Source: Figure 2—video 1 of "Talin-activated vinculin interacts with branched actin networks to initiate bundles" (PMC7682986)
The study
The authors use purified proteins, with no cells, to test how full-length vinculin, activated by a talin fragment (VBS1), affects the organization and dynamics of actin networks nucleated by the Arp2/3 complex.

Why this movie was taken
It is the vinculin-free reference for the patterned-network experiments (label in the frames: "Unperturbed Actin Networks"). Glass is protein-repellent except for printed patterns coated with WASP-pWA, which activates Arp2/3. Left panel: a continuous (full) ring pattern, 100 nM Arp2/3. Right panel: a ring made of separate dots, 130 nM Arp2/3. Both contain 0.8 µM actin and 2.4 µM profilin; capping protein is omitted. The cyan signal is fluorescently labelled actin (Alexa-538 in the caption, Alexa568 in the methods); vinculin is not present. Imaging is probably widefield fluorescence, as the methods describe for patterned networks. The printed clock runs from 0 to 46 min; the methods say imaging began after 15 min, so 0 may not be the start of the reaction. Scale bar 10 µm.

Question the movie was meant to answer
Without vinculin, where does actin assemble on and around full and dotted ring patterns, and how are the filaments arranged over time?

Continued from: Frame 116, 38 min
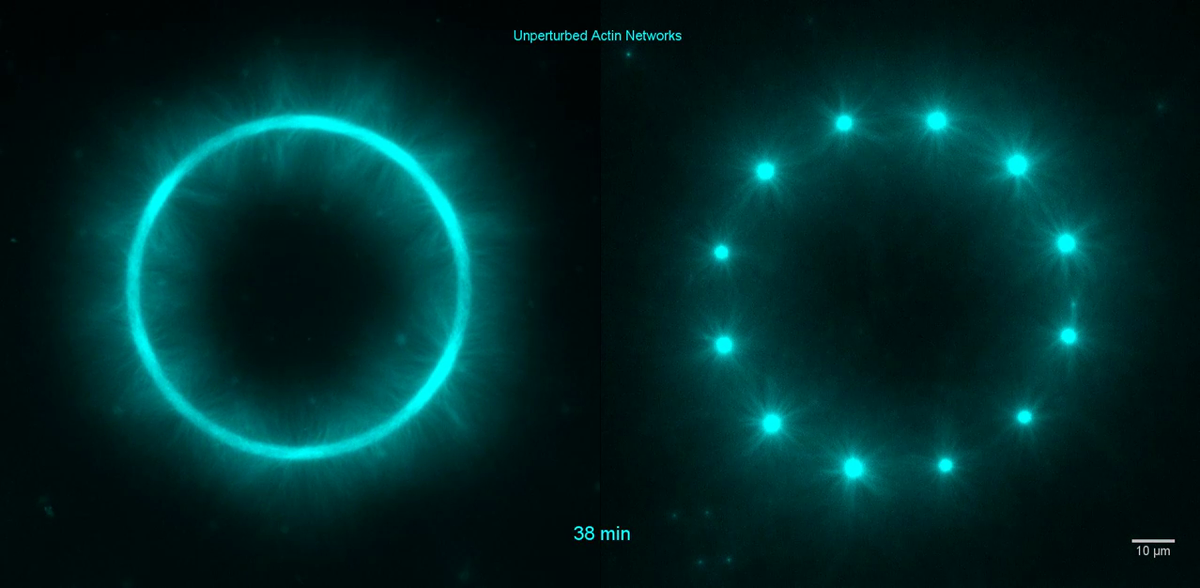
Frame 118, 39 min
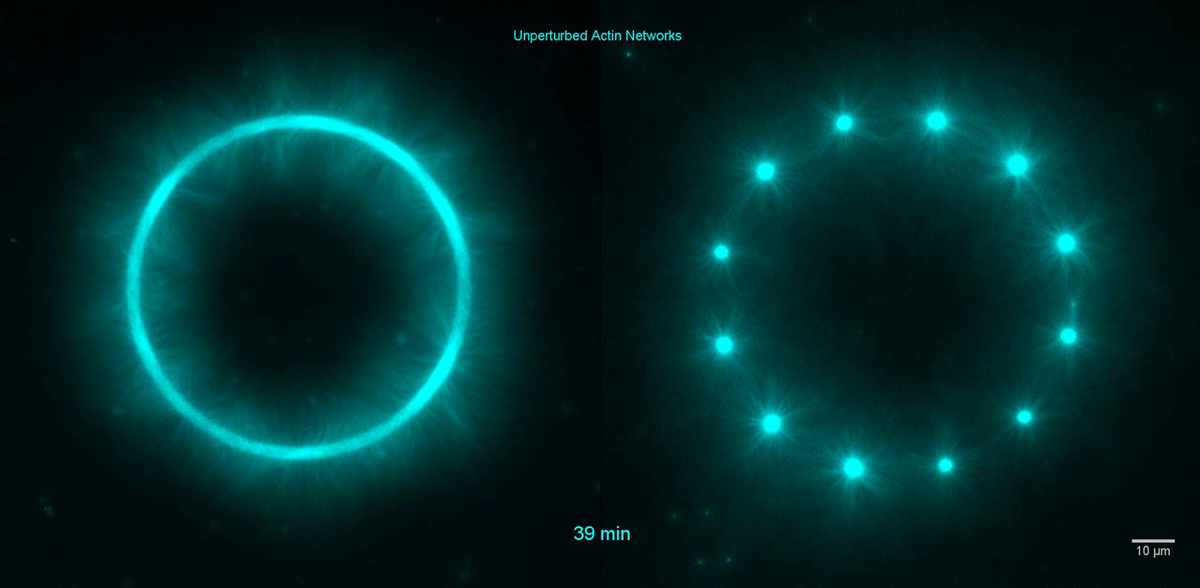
The asters on the dotted ring did not visibly change over this minute, and they keep their core ranking and reach. The full ring still shows its 38 min image, so it adds nothing here. The interval is too short to test monomer depletion further.

The links between asters are informative for their shape. The strand between the top two dots stays bowed toward the ring's interior, by about 3 to 4 µm, while the upper-right link runs nearly straight. With no motor in the mix, nothing should pull such filaments taut, so a slack link is expected. The small shifts in its curve are within frame-to-frame variation and probably reflect thermal bending or focus.

On the right side, a small actin spot stays on a short strand extending from one core toward its neighbour. It could be a trapped aggregate or a few branches on stray pWA, and it has not grown into a new aster. None of these links thickens into a robust bundle.

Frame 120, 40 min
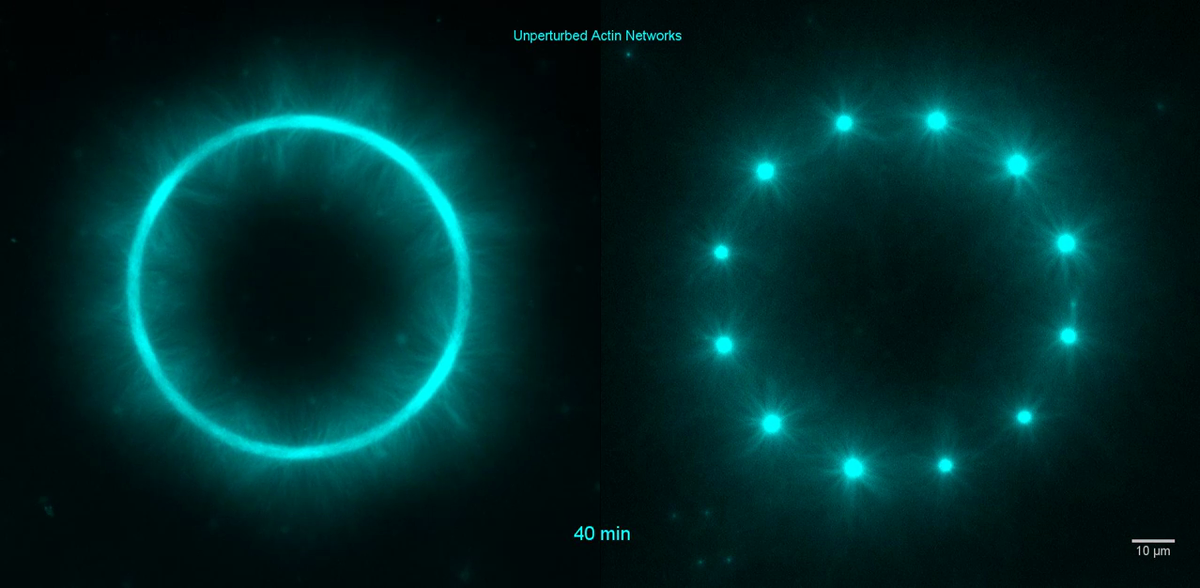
The actin networks barely changed over this minute. The full ring's fringe, its empty centre and the dotted ring's asters closely match the previous frame, and the slight differences in haze are no larger than frame-to-frame variation.

The run of frames is more informative than this one step. Since 35 min, free barbed ends at the starting monomer concentration would be expected to advance at least 5 to 7 µm. The fringe's edge has moved only about 1 µm, so growth continues at perhaps a fifth of that rate or less. A reduced monomer supply is the better reading, although sparse tips out of focus could still be missed.

The dense actin also stays confined to the printed ring and dots, despite abundant filaments beyond them that could serve as mothers. This fits surface-bound pWA keeping Arp2/3 activation local, so the fringe is probably mostly unbranched filament extensions. They remain fine and mostly radial, without robust bundles.

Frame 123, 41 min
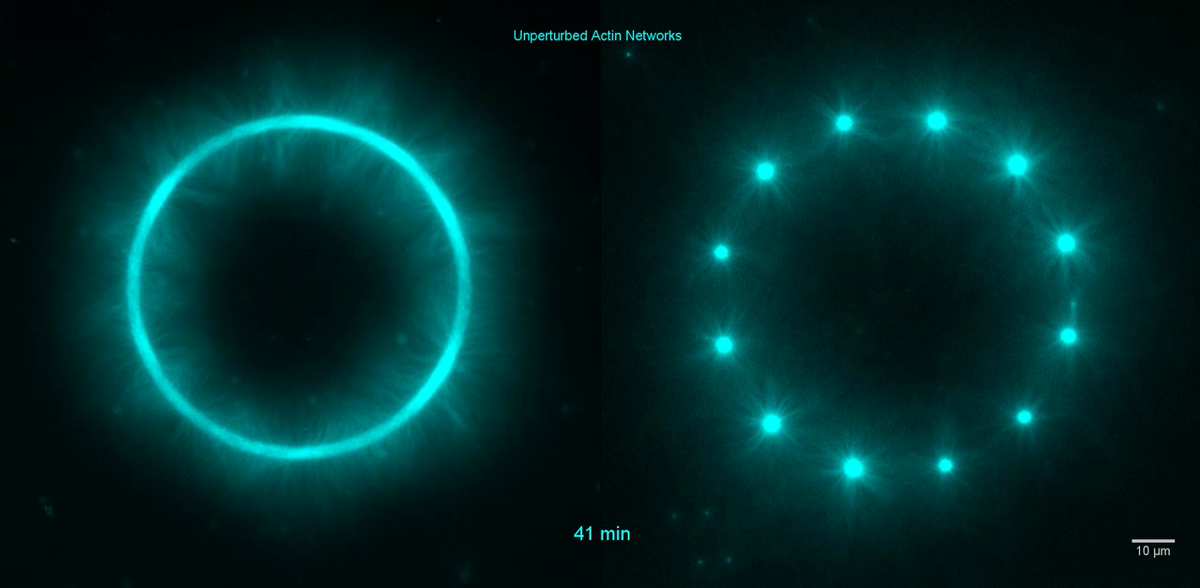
Neither panel has a new image after 40 min here, so this minute cannot test whether the fringe or the asters changed.

The layout already reached does show how the activator's geometry sets filament orientation. Around each isolated dot, filaments splay in many directions, whereas along the continuous ring they stand mostly perpendicular to it. Branching at about 70° should produce a spread of angles in both cases. On the ring, filaments tilted along the pattern probably run into neighbours or stay within the dense branched band, so mainly those pointing inward or outward extend freely. Crowding alone could thus align the strands. Even so, these near-parallel filaments remain a fine fringe and do not visibly gather into thick bundles without vinculin.

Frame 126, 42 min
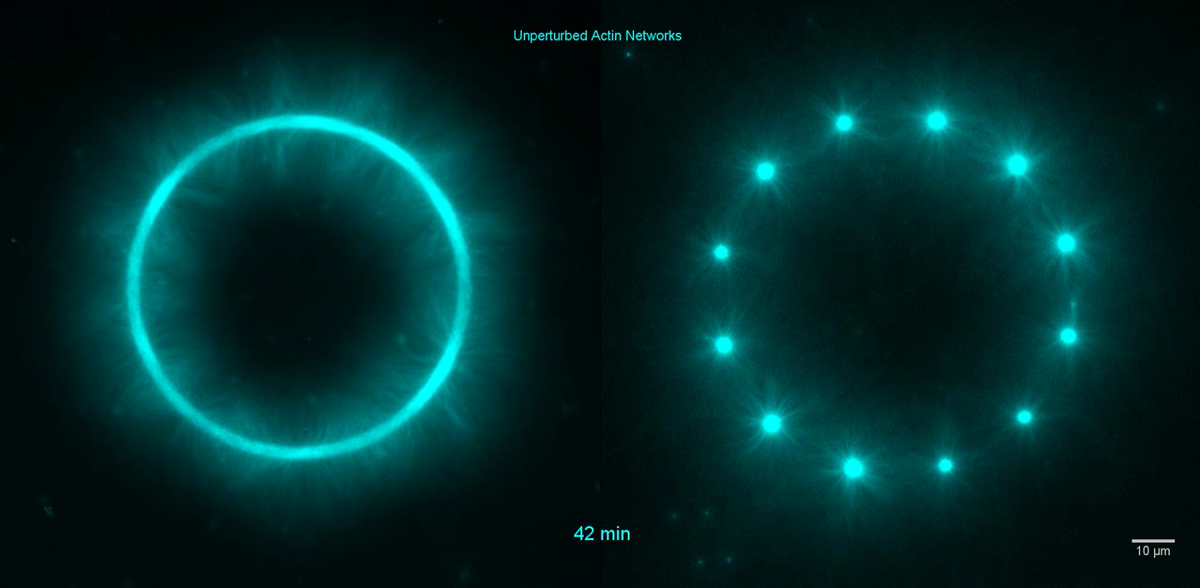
The full ring did not measurably change between its 40 and 42 min images. Its fringe advanced by no more than about 0.2 µm around the empty centre, and the strand outside the lower-right arc keeps its place and length. The dotted ring still shows its 40 min image, so it adds nothing new.

The lasting unevenness along the full ring fits a system that can build actin but has little means of recycling it. The oldest arcs still look densest, and in the last image of the dotted ring the late-starting dots look smallest. The listed mix contains no cofilin or other disassembly factor, which in cells would sever old filaments and return monomer for new growth. Early differences in nucleation are therefore probably preserved as monomer runs low, although uneven pWA coating would also preserve them. Slow exchange of subunits could continue unseen, because uniformly labelled actin does not report it.

The full ring's strands still have not gathered into thick bundles without vinculin.

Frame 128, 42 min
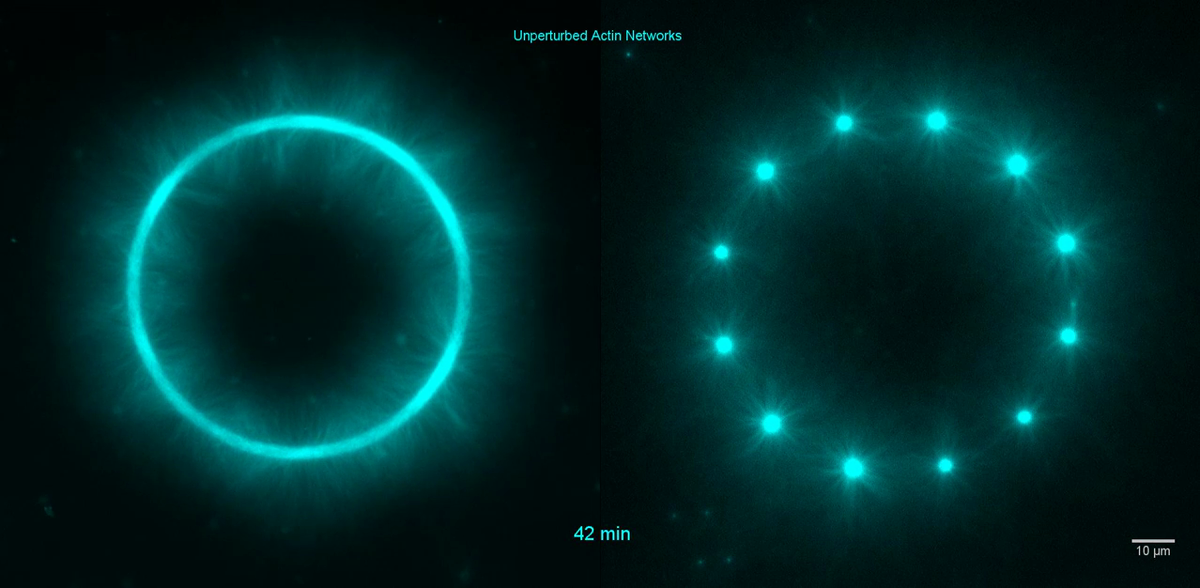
Neither panel has a new image here: both frames show the same 42 min full ring and the same dotted ring from 40 min. The interval therefore cannot test growth or movement.

The strand outside the lower-right arc is still informative when compared with earlier images. At 10 µm from the ring it has stayed within about half a micrometre of one position since roughly 8 min. With actin's known persistence length near 10 µm, the tip of a single free filament about 10 µm long, anchored only at its base, should wander by several micrometres. A strand this steady is therefore probably a few filaments side by side, or a filament confined by neighbours or touching the glass. Widefield imaging cannot tell these apart. Small groupings may thus exist without vinculin, and over that time the strand has brightened and lengthened slightly, but it has not visibly recruited its neighbours.

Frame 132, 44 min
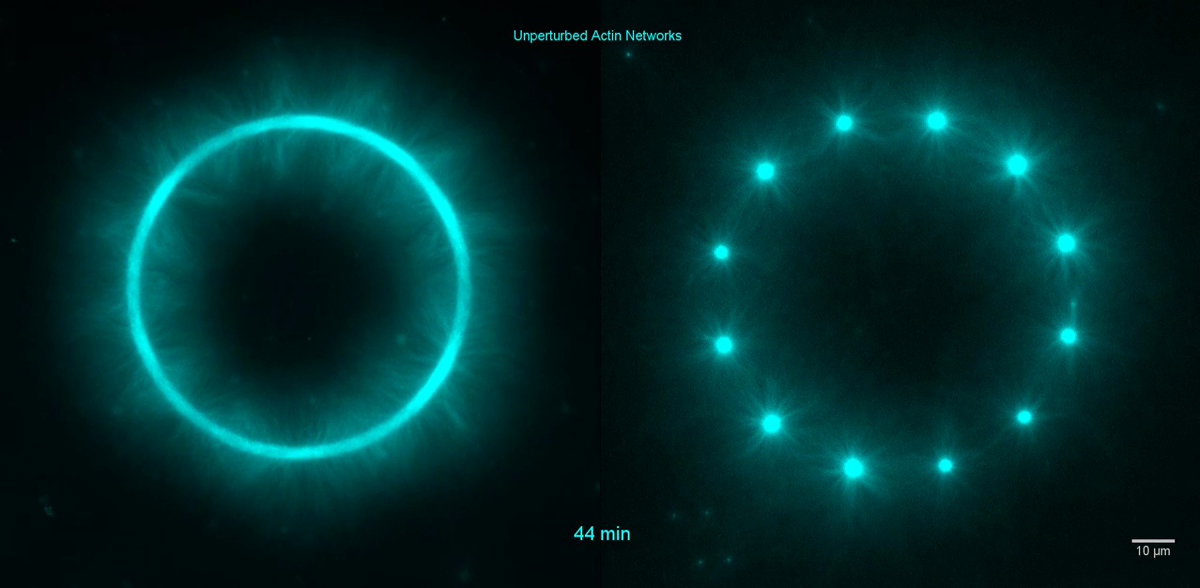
The full ring's fringe extends slightly over these two minutes, by perhaps half a micrometre, and is a little denser. The dotted ring still shows its 40 min image. Since 35 min, free barbed ends at the starting monomer concentration would be expected to gain roughly 9 to 13 µm, which would have closed much of the empty centre. The edge has instead moved about 2 µm. Growth is slow but continuing, as expected if monomer is low without being exhausted, although sparse or out-of-focus tips could be missed.

The fringe's profile also suggests how filament lengths are distributed. Actin is densest beside the ring and fades gradually toward the centre, as expected if filaments nucleated at different times end at different distances. Filaments leaning out of the focal plane would add to this fading. If all had started together and grown equally, the edge should be sharper.

Within this fringe, neighbouring strands still do not visibly merge into thick bundles without vinculin.

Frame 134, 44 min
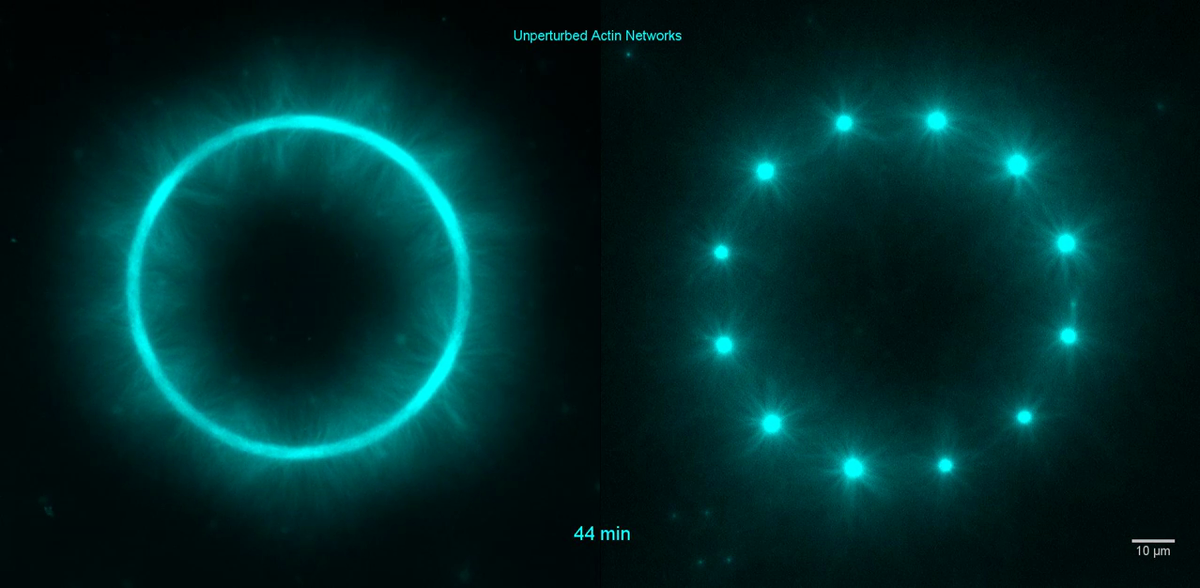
Neither panel has a new image here: both frames share the 44 min stamp and show the same networks, so nothing can be said about change in this interval.

The fringe's history up to this image does suggest that its filaments stay attached to the pattern. Arp2/3 branches are known to come apart with time. In other purified systems the junction is about thirty times more stable while it holds phosphate, but phosphate leaves mammalian branches within seconds (PMC13348673), so that protection should be brief here. A freed filament could drift away, yet the fringe has become denser, not thinner, over the preceding minutes. Debranching may be slow here, new growth may outpace it, or the crowded network may trap released filaments. Individual losses would be missed, because drifting single filaments would blur into the haze.

The strands remain fine and mostly radial, with no thick bundles formed without vinculin.

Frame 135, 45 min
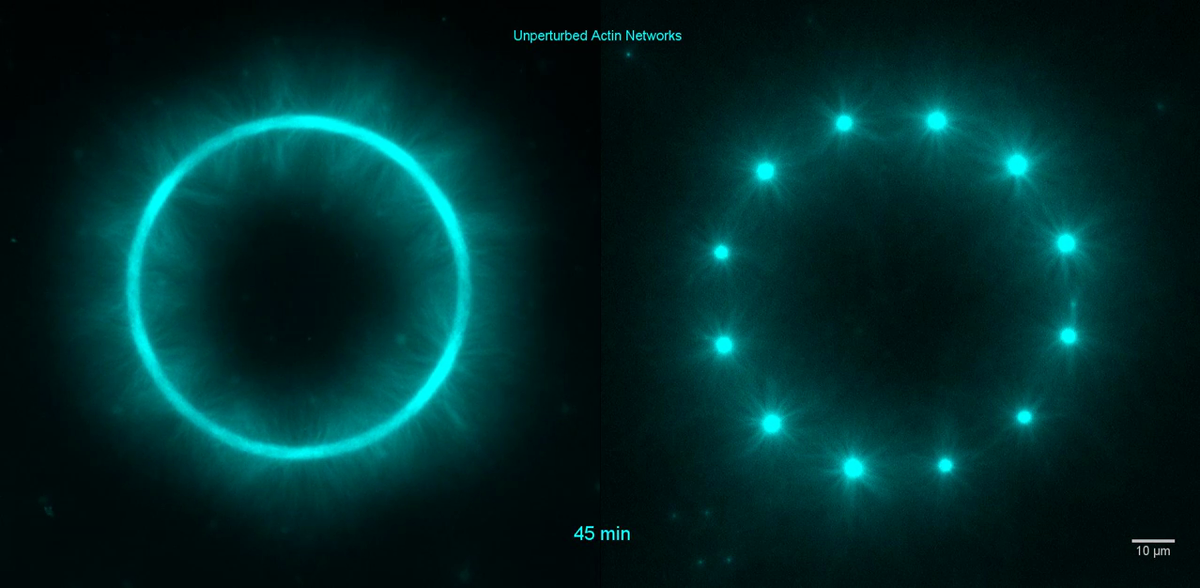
Neither panel has a new image over this minute: the full ring still shows 44 min and the dotted ring 40 min, so the interval cannot test growth.

By this late stage, the two patterns have given filaments different chances to bundle. On the full ring, about 39 µm in radius, the detectable fringe now reaches roughly 20 µm inward, so most filaments still stop short of those from the opposite side. They therefore mainly meet neighbours that probably share their polarity. Dots sit only about 20 µm apart, so filaments from adjacent asters can overlap, probably antiparallel. Neither arrangement has produced thick bundles, which suggests that crowding or contact alone is not enough without vinculin. Small groupings of a few filaments could still be present below what widefield imaging can separate.

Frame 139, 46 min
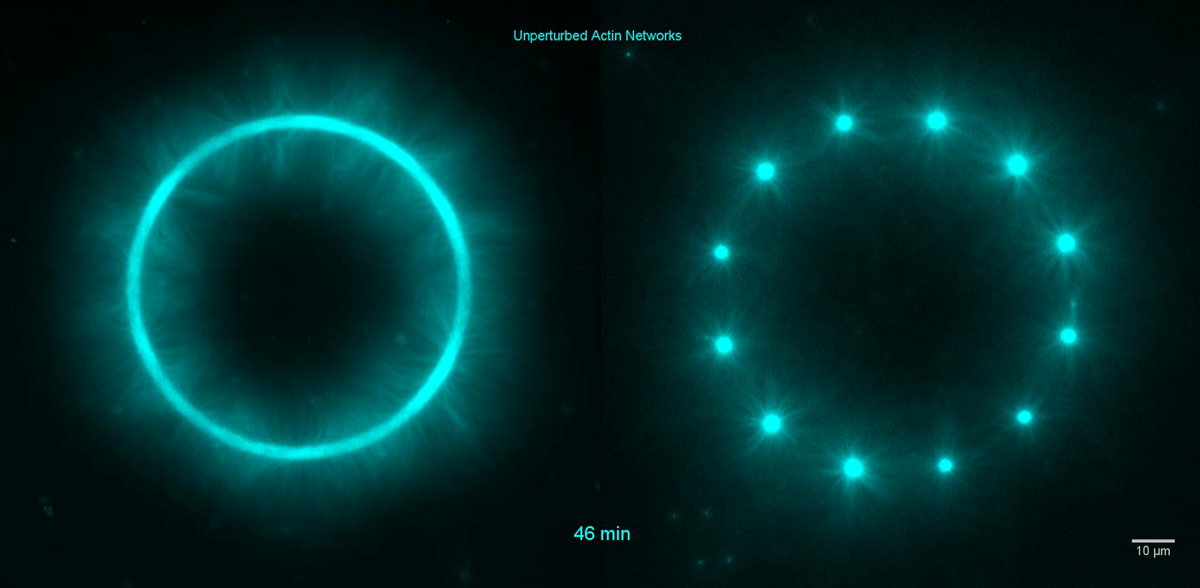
The full ring's newest image, from 46 min, hardly differs from the one before it: the fringe, the empty centre and the strand outside the lower-right arc are alike. The dotted ring still shows its 40 min image, so its asters cannot be judged this late.

The vinculin-free reference is now nearly complete. Dense actin, probably branched, assembles only where pWA is printed. Uncapped filaments extend from it, mostly perpendicular to the continuous ring and splayed around each dot. The early gaps and late dots were delayed rather than inactive, probably for lack of primer filaments. The full ring's fringe advanced at about 0.6 µm per minute at first and under 0.2 µm per minute lately, most likely because monomer ran low, but it did not stop.

Neighbouring asters stay separate apart from thin links, and neither pattern forms thick bundles. Thick bundles in a matched vinculin experiment would therefore be hard to attribute to crowding or filament overlap alone, though this movie does not rule out small groupings or continuing subunit exchange.

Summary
Printed WASP-pWA activates Arp2/3 on the glass, so dense, probably branched actin assembles there, while uncapped barbed ends elongate beyond it. At 0 min the full ring held separate arcs and the dotted ring nine asters and two faint dots; a twelfth dot started at 1 min. The widest gaps closed from both edges at close to 1 µm per minute per tip and were bridged by about 8 min, probably because filaments from neighbouring arcs primed new branching. The fringe's faint inner edge reached about 12 µm at 10 min, 17 µm at 24 min and 22 µm at 46 min, slowing from about 0.6 to under 0.2 µm per minute.

Assembly on the full ring therefore slowed but continued: actin 10 to 16 µm inside it rose about 40% from 24 to 34 min and a further 20% by 46 min. Most established asters changed little after about 25 min. Each full-ring image is held for 2 min and each dotted-ring image for 1 min, and the dotted ring has no new image after 40 min, so several late frames carry no new information.

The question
The movie answers where actin assembles clearly. Dense actin stays on the printed ring (continuous from about 8 min) and on the twelve dots, with finer filaments around them. It answers filament arrangement partly. Along the full ring, fine strands stand mostly perpendicular on both sides (to 46 min); around dots, they splay into asters (to 40 min). By 11 min thin links join some neighbouring dots, later also the twelfth dot, and they stay thin. No thick bundles form. The full ring's fringe stays nearly smooth along its circumference, whereas in the paper's vinculin movie on a full ring the same measure of strand contrast is about five to ten times higher, with curved, separate strands. That ring is smaller and its display differs, but the absence here is not a failure to detect bundles. Branches, polarity, single filaments and small bundles are unresolved, and uniformly labelled actin cannot show turnover.

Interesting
1. Late gaps on the full ring keep gaining actin to 46 min, whereas two of the three late dots level off from about 25 min, still below most older asters; the third nearly matches the weakest older ones. Neighbours may supply primers along continuous pWA, and monomer may be used up sooner around the dots. Low to moderate confidence, because the old arcs and cores are saturated and coating or imaging may differ. Adding preformed filament seeds should abolish the delays, and imaging labelled pWA would test coating.

2. The full ring's fringe gains more in density than in reach. Shorter, younger filaments may be filling in behind older ones, or branching may continue on the pattern, while low monomer slows the tips. Other pWA patterns locally consume their monomer (PMC5608943). Here the background around the dotted ring falls by more than half in 25 min, which fits depletion, but stationary specks also dim, so bleaching, focus and display shifts cannot be excluded. Adding a second actin colour at 30 min and imaging by TIRF would show where new subunits enter.

3. The fringe is brighter inside the ring than outside, about 1.4-fold at 12 µm late in the movie. Inward filaments converge, and geometry alone would predict about 1.9-fold, so no extra inward nucleation is needed. Convergence might favour contacts or bundling once a crosslinker is present. Low to moderate confidence, since haze from the whole ring also adds up inside. Rings of different radii, or a straight line as control, imaged confocally would test this.

